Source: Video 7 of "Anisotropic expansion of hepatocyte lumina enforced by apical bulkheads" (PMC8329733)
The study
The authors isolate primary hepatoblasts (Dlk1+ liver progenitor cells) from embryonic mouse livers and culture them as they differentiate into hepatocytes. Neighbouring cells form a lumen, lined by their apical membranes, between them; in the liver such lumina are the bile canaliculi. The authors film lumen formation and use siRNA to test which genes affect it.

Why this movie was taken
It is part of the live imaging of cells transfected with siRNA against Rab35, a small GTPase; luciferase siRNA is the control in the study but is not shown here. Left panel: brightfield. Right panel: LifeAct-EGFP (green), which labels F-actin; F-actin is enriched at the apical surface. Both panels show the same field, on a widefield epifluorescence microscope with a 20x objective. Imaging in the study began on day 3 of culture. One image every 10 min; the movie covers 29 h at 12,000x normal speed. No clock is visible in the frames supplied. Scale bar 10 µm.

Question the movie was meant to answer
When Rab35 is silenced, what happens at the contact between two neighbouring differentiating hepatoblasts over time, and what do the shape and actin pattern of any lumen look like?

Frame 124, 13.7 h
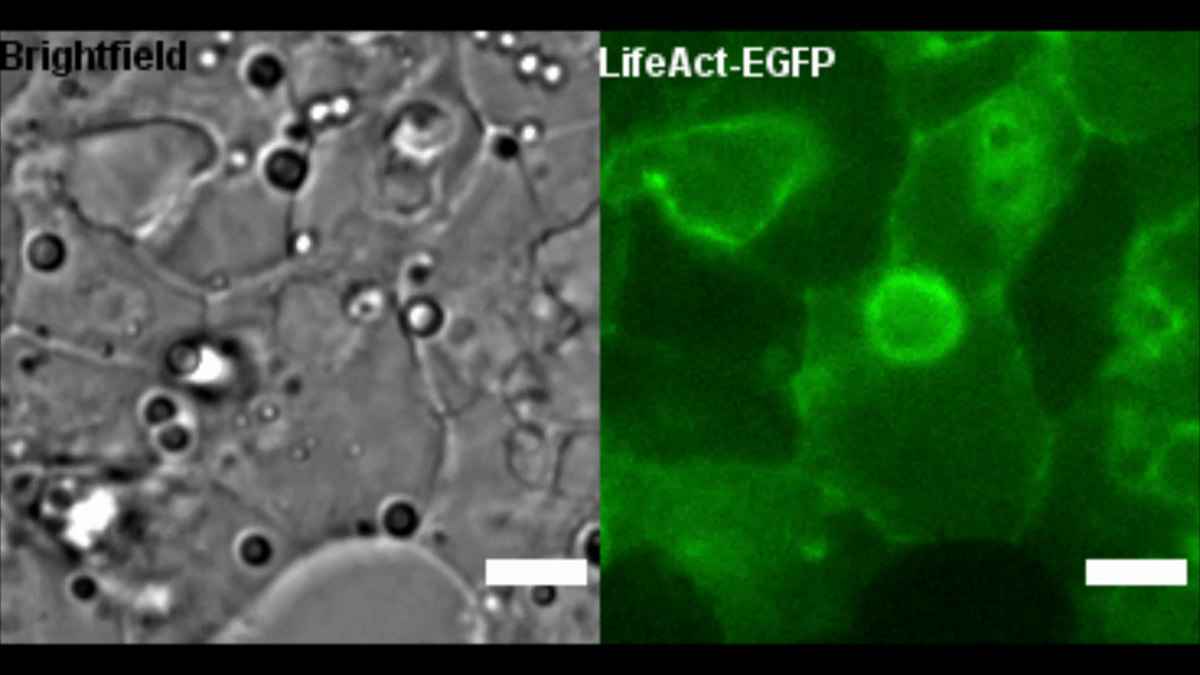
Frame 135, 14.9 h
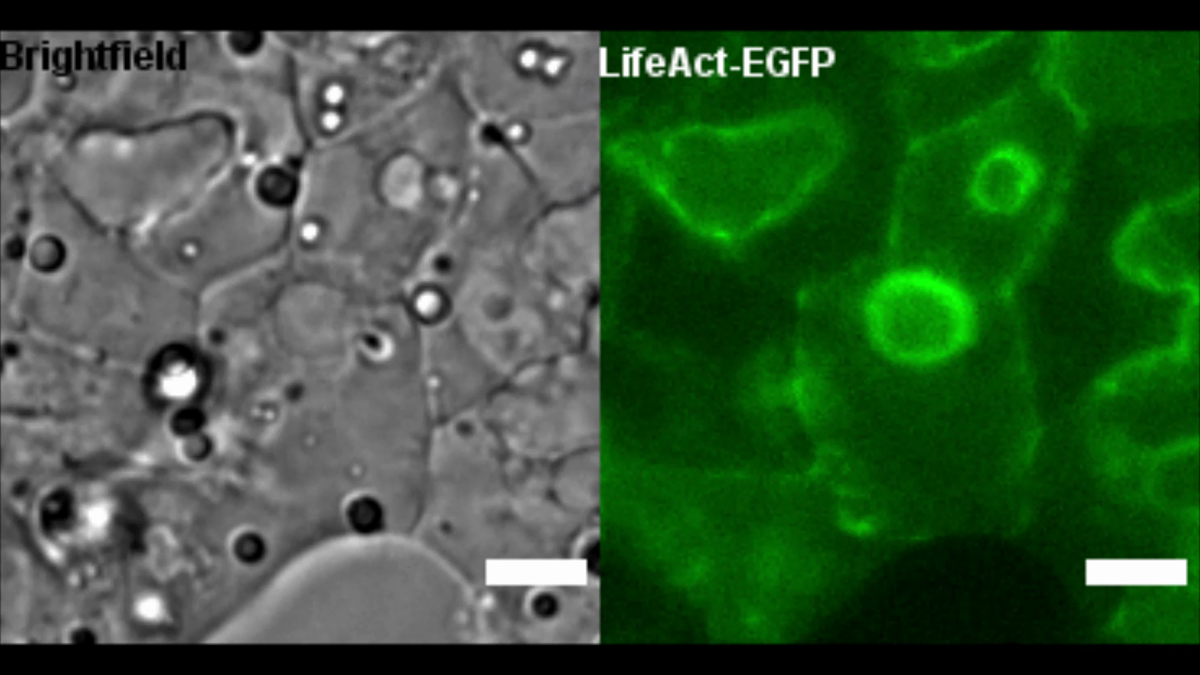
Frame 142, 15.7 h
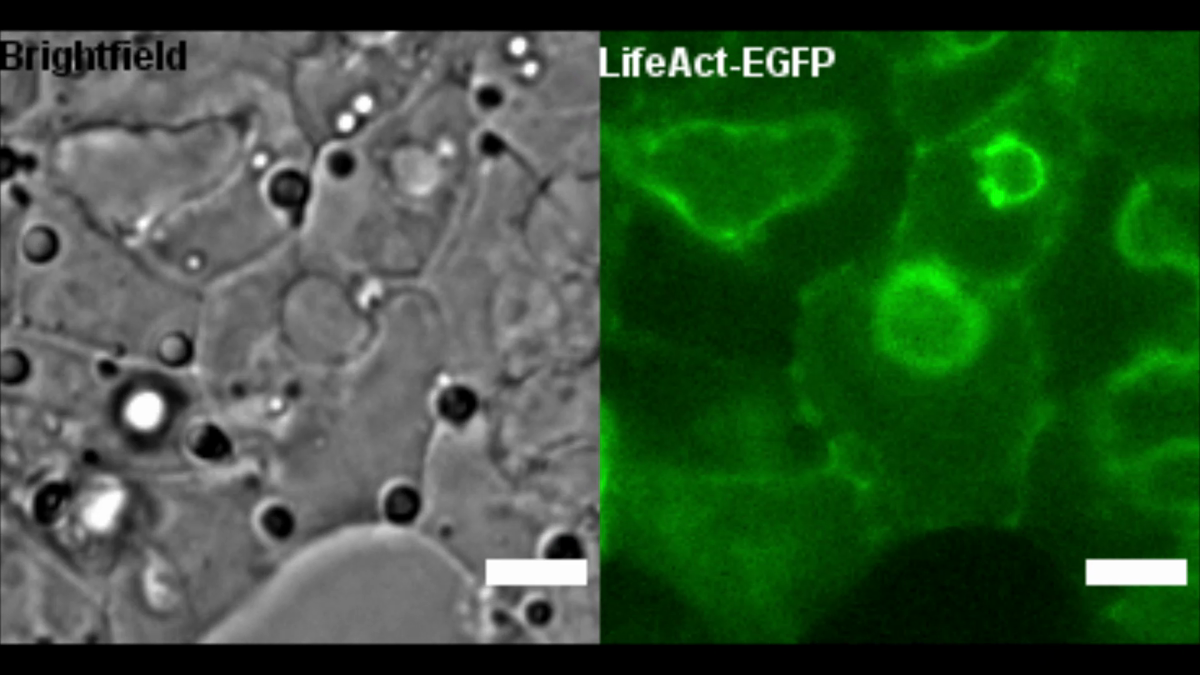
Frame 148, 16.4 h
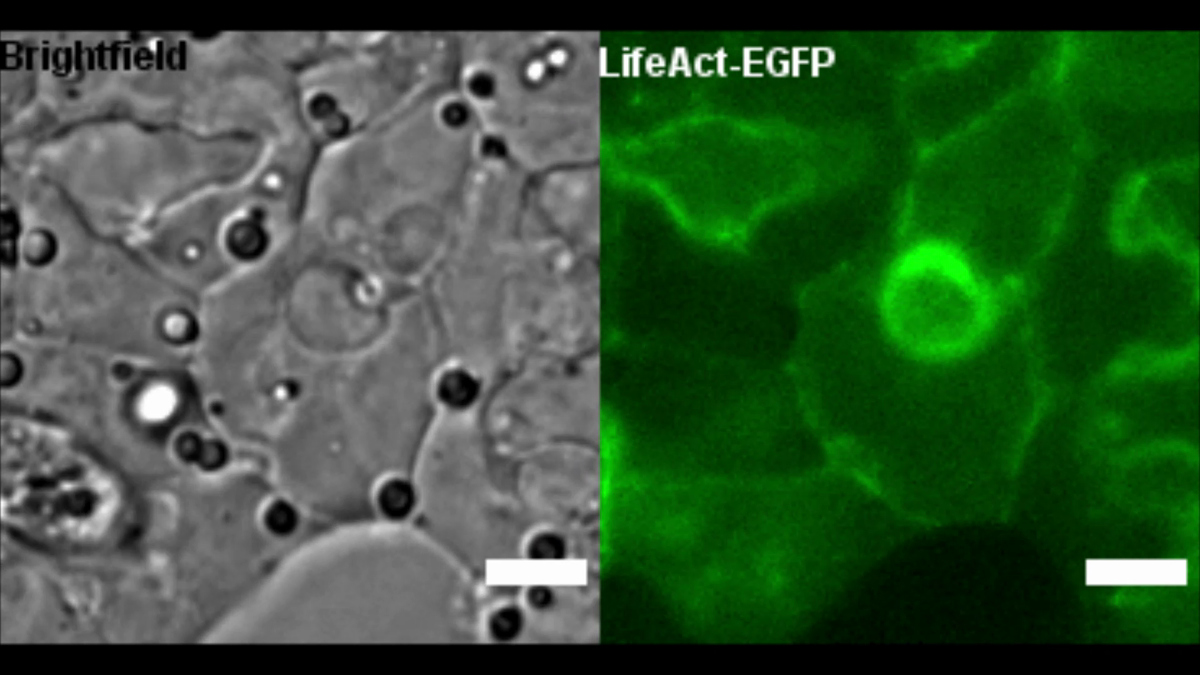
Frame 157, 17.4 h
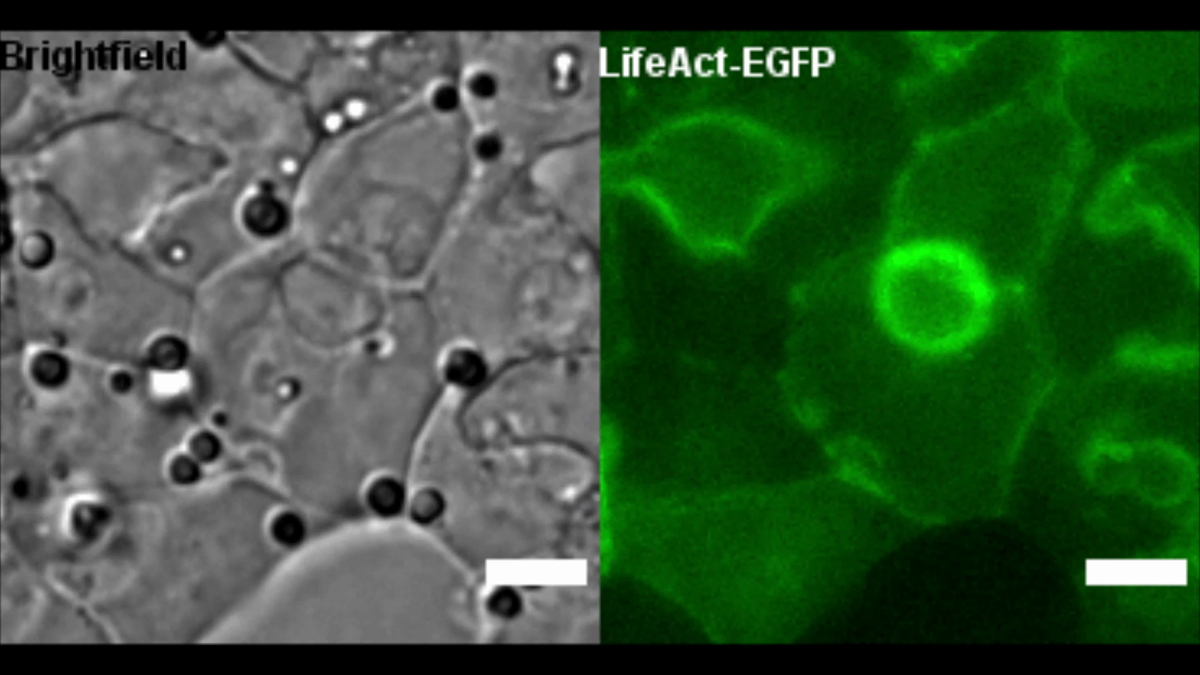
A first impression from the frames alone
An actin-coated vacuole loses its coat just before the lumen gains an actin crescent and starts widening again. Seen: at 15.7 h the ring is thin, very bright and carries dense lobes on one side. By 15.9 h it is gone, and from 16.0 h a thick LifeAct crescent stands on the lumen wall facing the same cell. The notes measure the lumen at a steady 8.7 µm between walls for about 50 min, then 9.2 µm by 16.4 h. Known: actin coats form on large secretory vacuoles and help expel their contents, and some epithelia deliver apical membrane in large vacuoles. Inference: the oval cell may add a packet of apical membrane, actin and fluid to a lumen that otherwise fills gradually, in cells whose apical trafficking should be impaired by Rab35 siRNA. Weak points: no opening is visible, images are 10 min apart, and the refractile body at the lumen edge could be the older vesicle that was already beside the lumen at 15.4-15.7 h.

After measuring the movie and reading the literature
Vacuoles shed their actin shell and shrink
In two films of cultured liver progenitor cells, a fluid-filled vacuole lost its actin wrapping within ten minutes and the bare vacuole then shrank; one ended beside the shared lumen, but others shrank where no lumen was near, so delivery into the lumen is not shown.

What cannot be tested comes first: there is no membrane label, no depth and no faster imaging, so neither a fusion pore nor the cause of shrinkage can be checked here.

The oval cell in this Rab35-silenced culture contains an actin-lined compartment. At 9 h it has a neck to actin at the cell's far corner, by 10.5 h it is a closed ring, by 13 h two rings. It may be a lumen taken into the cell; that is inference.

The first reader's coat loss is real: the ring brightens to 15.67 h, has a quarter of its signal 10 min later and none by 16.0 h. The reader missed that the vacuole survives. At 15.83 h a bare 4.3 µm sphere lies beside an actin remnant; at 16.0 h a 4.0 µm body lies beside the lumen and dwindles unevenly to about 2 µm by 16.67 h. It is not the older body at the lumen edge.

The lumen side is weaker. The wall facing the oval cell thickens after coat loss, but it was brighter than the rest from about 14.5 h and the ratio peaked before coat loss, at 15.33 h. Diameter is flat near 8.6 µm to 15.83 h and 9.13 µm at 16.17 h. That is the largest 20-min change, yet the fitted gap is within placebo scatter.

Must the vacuole empty into the lumen? Bare bodies shrank in 3 of 3 episodes, and in 2 of the 3 no lumen was beside them. In the same cell a body went from 4.1 to 1.1 µm between 14.0 and 15.0 h with no crescent. In Video 2, not described as silenced, an actin-lined body lost its shell between 8.83 and 9.0 h and left two spheres, gone by 9.67 h. Rates are all near 3 µm of diameter per hour, but with different thresholds and chosen intervals, so this is only rough agreement.

Several results cut the other way. The late body does reach the wall, in 1 of 3 episodes, as the crescent thickens, and the volumes are compatible with delivery. Escape through a gap in the coat is not supported: the coat was no more uneven at 15.67 h than before. In Video 2 most of the volume was lost unseen.

The paper does not mention the vacuole in the passages read, though the ring is visible and unlabelled in Fig. 6a. Coated and bare giant vacuoles are known in pancreatic acinar cells. What is left as new is 2 coat-loss events followed by shrinkage, in two movies of hepatoblasts.

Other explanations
A. Delivery to the lumen (first reader): 25%. For: body at the wall from 16.0 h, crescent strongest 16.0-16.5 h, lumen +0.56 µm in 20 min; a 4.3 µm sphere (about 42 µm³) would widen an 8.57 µm sphere to about 8.9 µm, so volume is compatible (own calculation). Against: no opening seen; 2 of 3 shrinking episodes have no lumen beside them; the wall asymmetry began at about 14.5 h; the step is within placebo scatter. n = 1, and shrinkage elsewhere does not exclude delivery here.

B. Focus: the vacuole leaves the plane and the lumen enters it; 10%. For: the whole lumen rim dims at 15.67 h and brightens after. Against: the sphere is visible without coat beside an in-plane actin remnant at 15.83 h, and the neighbouring lumen is nearly unchanged.

C. Bare spheres are unrelated drifting droplets; 5%. For: many such bodies drift in the field. Against: they appear at coat loss in both movies and fade where they are.

D. A Rab35-specific defect: disfavoured but untested. Video 2 is not described as silenced, but it is one event and no luciferase-siRNA movie is supplied.

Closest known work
Nearest: PMC6023832 (opened by passages): pancreatic acinar cells; giant (>2.5 µm) endocytic vacuoles from post-exocytic structures carry complete or fenestrated LifeAct coats, 72% have none, and they may rupture or fuse with the plasma membrane, including apically. Same: actin-coated and bare large vacuoles. Left as new: in 2 events in hepatoblasts, coat loss within 10 min followed by shrinkage of the bare vacuole over about 40 min; I did not see this in the passages read.
PMC9930133 (opened by passages): hepatocyte cultures; injected pressure makes the apical membrane bleb inward, ascribed to rupture of the apical actomyosin cortex (citing Gupta 2017, not opened). Same: membrane leaving its actin cortex. Differs: canaliculi under injection, no free shrinking vacuole.
Abstracts only: PMC4359923 and PMC7348895 (actin coats on fused vesicles contract to expel content); PMC5598984 and PMC7307772 (endothelial vacuoles build a lumen); PMC9944300 (inverse-bleb model of giant vacuoles).

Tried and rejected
Lumen step: right time, but the fitted gap is within placebo range. Global drift or focus jump: not supported. Crescent created by coat loss: rejected, the asymmetry starts over an hour earlier, although the wall thickens afterwards. Body at the lumen edge as the arriving vacuole: rejected. Gap in the coat as the exit: not supported by the azimuth profile. Automatic diameter fit: unstable, replaced by thresholded areas, which also picked up other bright patches, so bodies were matched by position. The Video 2 coat window is contaminated by a bright neighbour at 8.5 h (max 210) and from 9.67 h (57k-99k), so only 8.83 to 9.50 h is used. Lumen radii in a check are invalid (scale bar not found) and were redone in a check.

